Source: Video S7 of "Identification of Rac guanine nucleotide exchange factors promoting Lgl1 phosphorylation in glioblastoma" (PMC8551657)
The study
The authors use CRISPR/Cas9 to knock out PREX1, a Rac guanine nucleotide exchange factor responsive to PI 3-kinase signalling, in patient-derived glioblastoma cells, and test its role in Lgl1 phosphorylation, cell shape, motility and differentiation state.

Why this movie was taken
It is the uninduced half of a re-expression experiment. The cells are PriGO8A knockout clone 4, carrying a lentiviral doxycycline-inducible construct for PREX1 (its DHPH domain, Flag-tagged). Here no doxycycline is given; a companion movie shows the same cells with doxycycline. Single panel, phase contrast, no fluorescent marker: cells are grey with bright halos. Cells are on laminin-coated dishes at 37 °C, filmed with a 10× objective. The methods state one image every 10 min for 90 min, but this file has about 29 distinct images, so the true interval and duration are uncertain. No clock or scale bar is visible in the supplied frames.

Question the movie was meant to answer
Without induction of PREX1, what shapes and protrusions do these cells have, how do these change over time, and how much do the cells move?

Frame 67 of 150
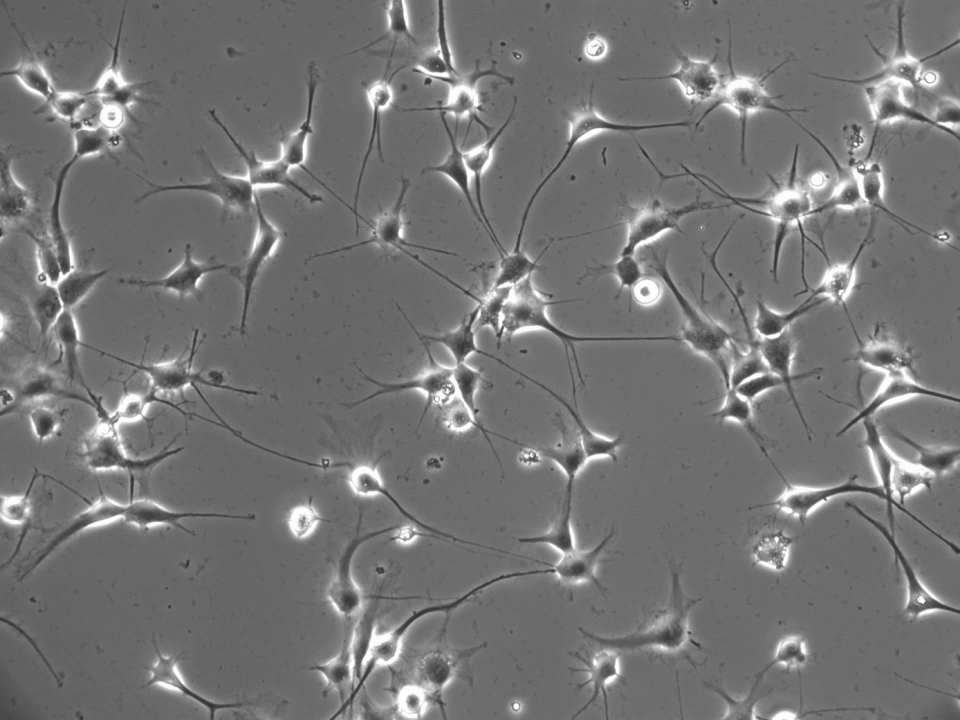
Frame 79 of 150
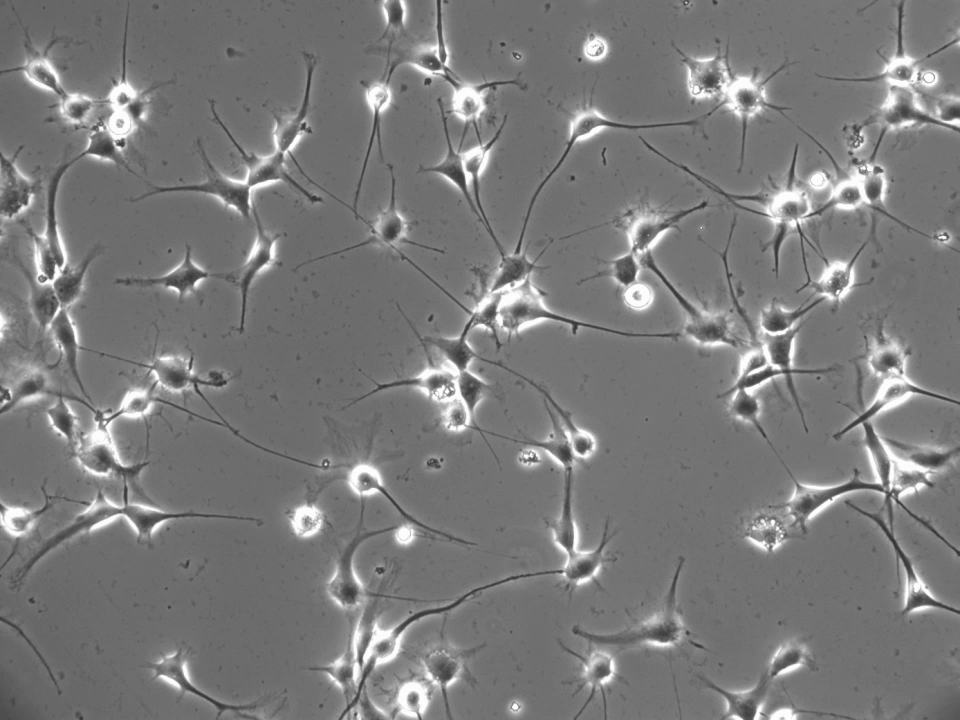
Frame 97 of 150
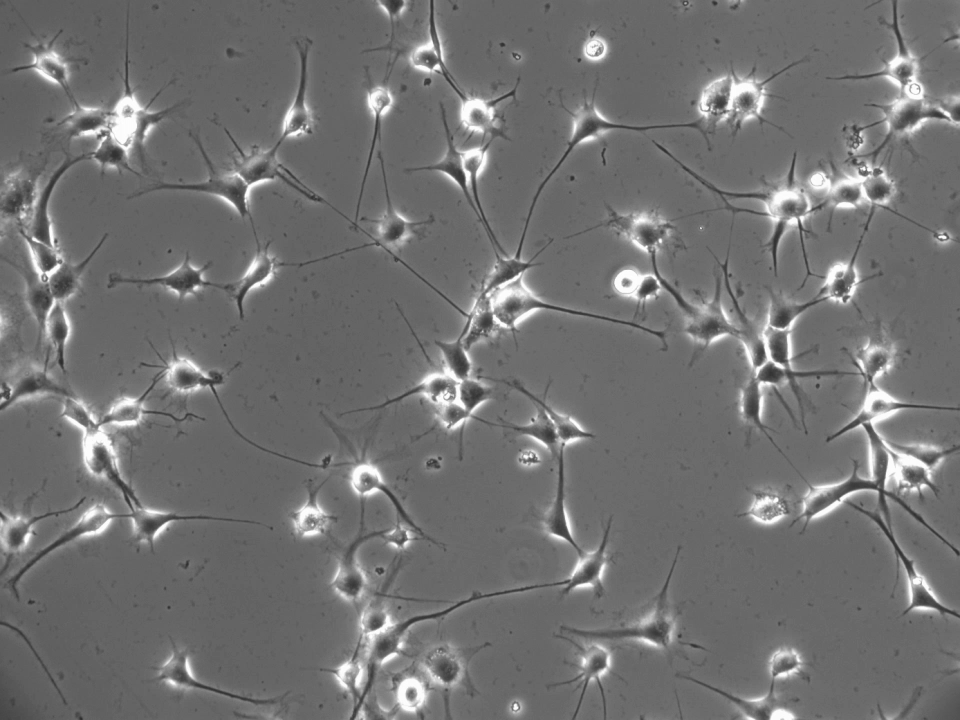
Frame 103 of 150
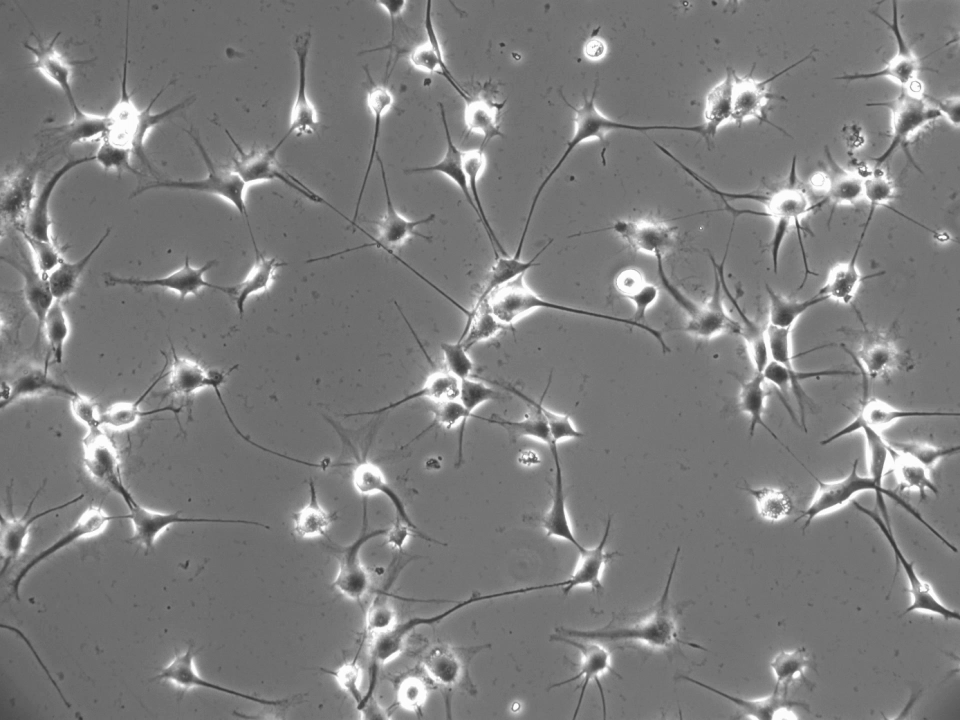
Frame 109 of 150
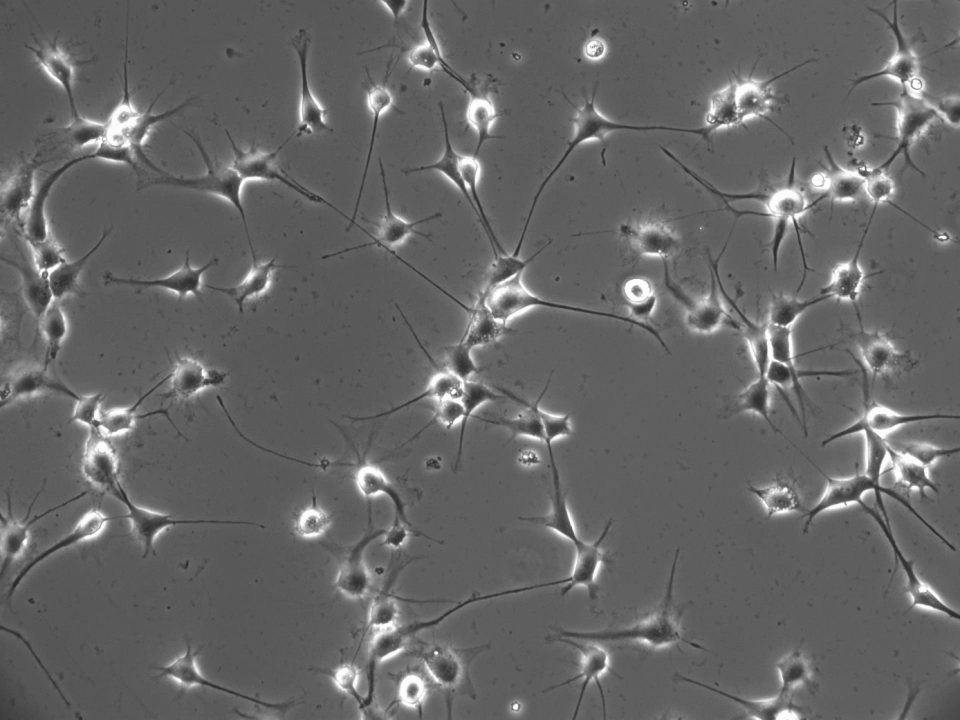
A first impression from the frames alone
Neuron-like stepwise soma translocation persists without induced PREX1 and ends in sudden rounding. Seen: the soma stays behind an advancing fanned tip. It loses its trailing tail by 139, then jumps nearly two soma widths in one image step, takes up the process and becomes a bright sphere by 145. Established: migrating neurons and some glioma cells extend a leading process first, and the soma follows in steps driven by actomyosin or dynein. Inference: losing PREX1-driven Rac may leave or unmask this saltatory mode while broad lamellipodial crawling is rare. The final rounding straight after the jump is unexplained; detachment, mitotic entry or whole-process contraction all fit.

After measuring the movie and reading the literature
A gliding cell lets go and balls up
One brain tumour cell lacking PREX1 glides steadily behind a fan-tipped arm, then loses its tail, jumps forward and becomes a ball; no test here ties this to the missing PREX1.

The tests that would settle the mechanism (myosin, dynein, adhesion or chromatin imaging, and a longer film) cannot be run here. What follows is one cell, with a few hand-picked comparisons.

That cell is real and can be followed. The file holds 25 evenly spaced images, with drift of about three pixels at most. A debris clump stuck to the dish gives a landmark that the cell body crosses and leaves behind.

"Stepwise" does not survive measurement. From frame 61 to 133 the fanned tip advances about five pixels per image. The cell body follows in 12 steps of 4 to 14 pixels, and the gap between them stays at 77 to 86 pixels. The steps are not perfectly even: the largest coincides with loss of a thread to neighbouring cells. Faster cycles between images cannot be excluded.

The ending is abrupt. By frame 139 the trailing tail has gone. The body moves 24 and then 41 pixels, and ends as a bright disc beside remnants of its own fan. This fits release of the rear followed by contraction toward the remaining attachment, which I put at about 60 percent. A quick passive recoil alone fits less well, because the larger jump follows the tail loss by one image.

One other knockout cell, in S2, repeats the sequence: it loses its rear link, moves 37 pixels in one step, becomes compact and spreads again. Two further knockout cells round to nearly the same size. One becomes two-lobed, and the other, in a crowded cluster, appears to divide. Neither jumped as far. One parental cell in S1 becomes a sphere and re-spreads by the next image. So size and roundness cannot tell mitosis from temporary retraction, and the target film stops at the sphere.

The PREX1 link is unsupported rather than refuted. One induced cell in S8 shows fan-led advance with tail release but no sphere, and one parental cell shows reversible rounding. I found the complete sequence only in two knockout cells, but these were not systematic counts.

The source paper reports dynamic thin extensions, fewer lamellipodia, slower movement and raised doublecortin. Its Fig 5 plots speeds only; I found no mention of this event in the passages and figures read. Leading-process-first movement with rear retraction is known in Schwann cells, and actomyosin-driven coupled movement in U87 glioma cells. This is a further example of known behaviour; soma transport before division remains a weak, untested possibility.

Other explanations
For the sphere's nature (compatible with release):
1. Mitotic rounding, about 40%. For: 2 other knockout cells rounded at similar size (28.1 and 28.7 px; target 29.7) and then divided or appeared to: S2, two-lobed at frame 55, four images later; target-movie neighbour, dark bar about 55-79, apparently two bodies by 103-109 in a crowded cluster, judged by eye. Against: 0 of these 2 made a comparable jump (S2 about 16 px); no plate or division is seen in the target.
2. Temporary non-mitotic rounding, about 40%. For: 1 S2 cell and 1 S1 parental cell re-spread; the S1 cell was spherical at 31, spread at 37, compact at 55. Against: no re-spreading is filmed in the target.
3. Detachment or death, about 15%. For: bright-halo area rises from about 4.9% to 5.9% here while S8 stays at 4.1-5.0%. Against: fan remnants, no blebs seen.
For the movement:
4. Neuronal saltation, about 10%. Against: 0 of 12 steps before frame 133 is a jump of outlier size. Sub-interval cycles untested.
5. PREX1 loss creates or unmasks this, about 10%. Components occur in 1 cell each in parental S1 and PREX1-induced S8, but the full sequence was not found there; it was found only in knockout cells (2 cells). That pattern leans toward the reader, but with two hand-picked cells and unequal films it cannot test the link.
6. Another cell entering or a splice, under 3%. The original body is gone, the sphere lies at its fan, spacing is regular.

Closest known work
Nearest opened: PMC3522601, cultured Schwann cells. Same: a bipolar cell extends a leading process, the nucleus moves along it, the rear retracts, some trailing processes vanish within half an hour; myosin II inhibition at the rear collapses the trailing process and speeds the soma. Differs: normal glia, no PREX1, no terminal sphere in the passages read. What is left as new: only that one PREX1-null glioblastoma cell does this and ends as a sphere.
PMC3972233 (opened): U87 coupled nucleus and cell movement driven by actomyosin, C6 nuclear movement by dynein. Same: glioma, coupled movement, protrusion-retraction. Differs: micropatterned lines, no Rac GEF knockout.
PMC7490296 (abstract only): neurons repeat process extension and soma translocation; the repetition is not seen here.
PMC6863396 (abstract only): rear retraction under low membrane tension and RhoA; other setting.
PMC7467727 (abstract only): outer radial glia migration and mitotic behaviour; a lead only.

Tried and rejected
A crude global counter of round bright bodies merges and misses cells; it was not used to compare genotypes. Halo segmentation merged the neighbouring mitotic sphere from frame 55 onward, so that cell was judged by eye. Debris tracking failed before frame 115 while the cell covered it. The tip measurement failed its background control at frame 139. Splice, drift and identity switch were rejected. Genotype frequencies were not compared: one or two events per film and unequal durations give no power. Searches for glioblastoma somal translocation before mitosis gave no direct glioma match; the search covers only open titles and abstracts.

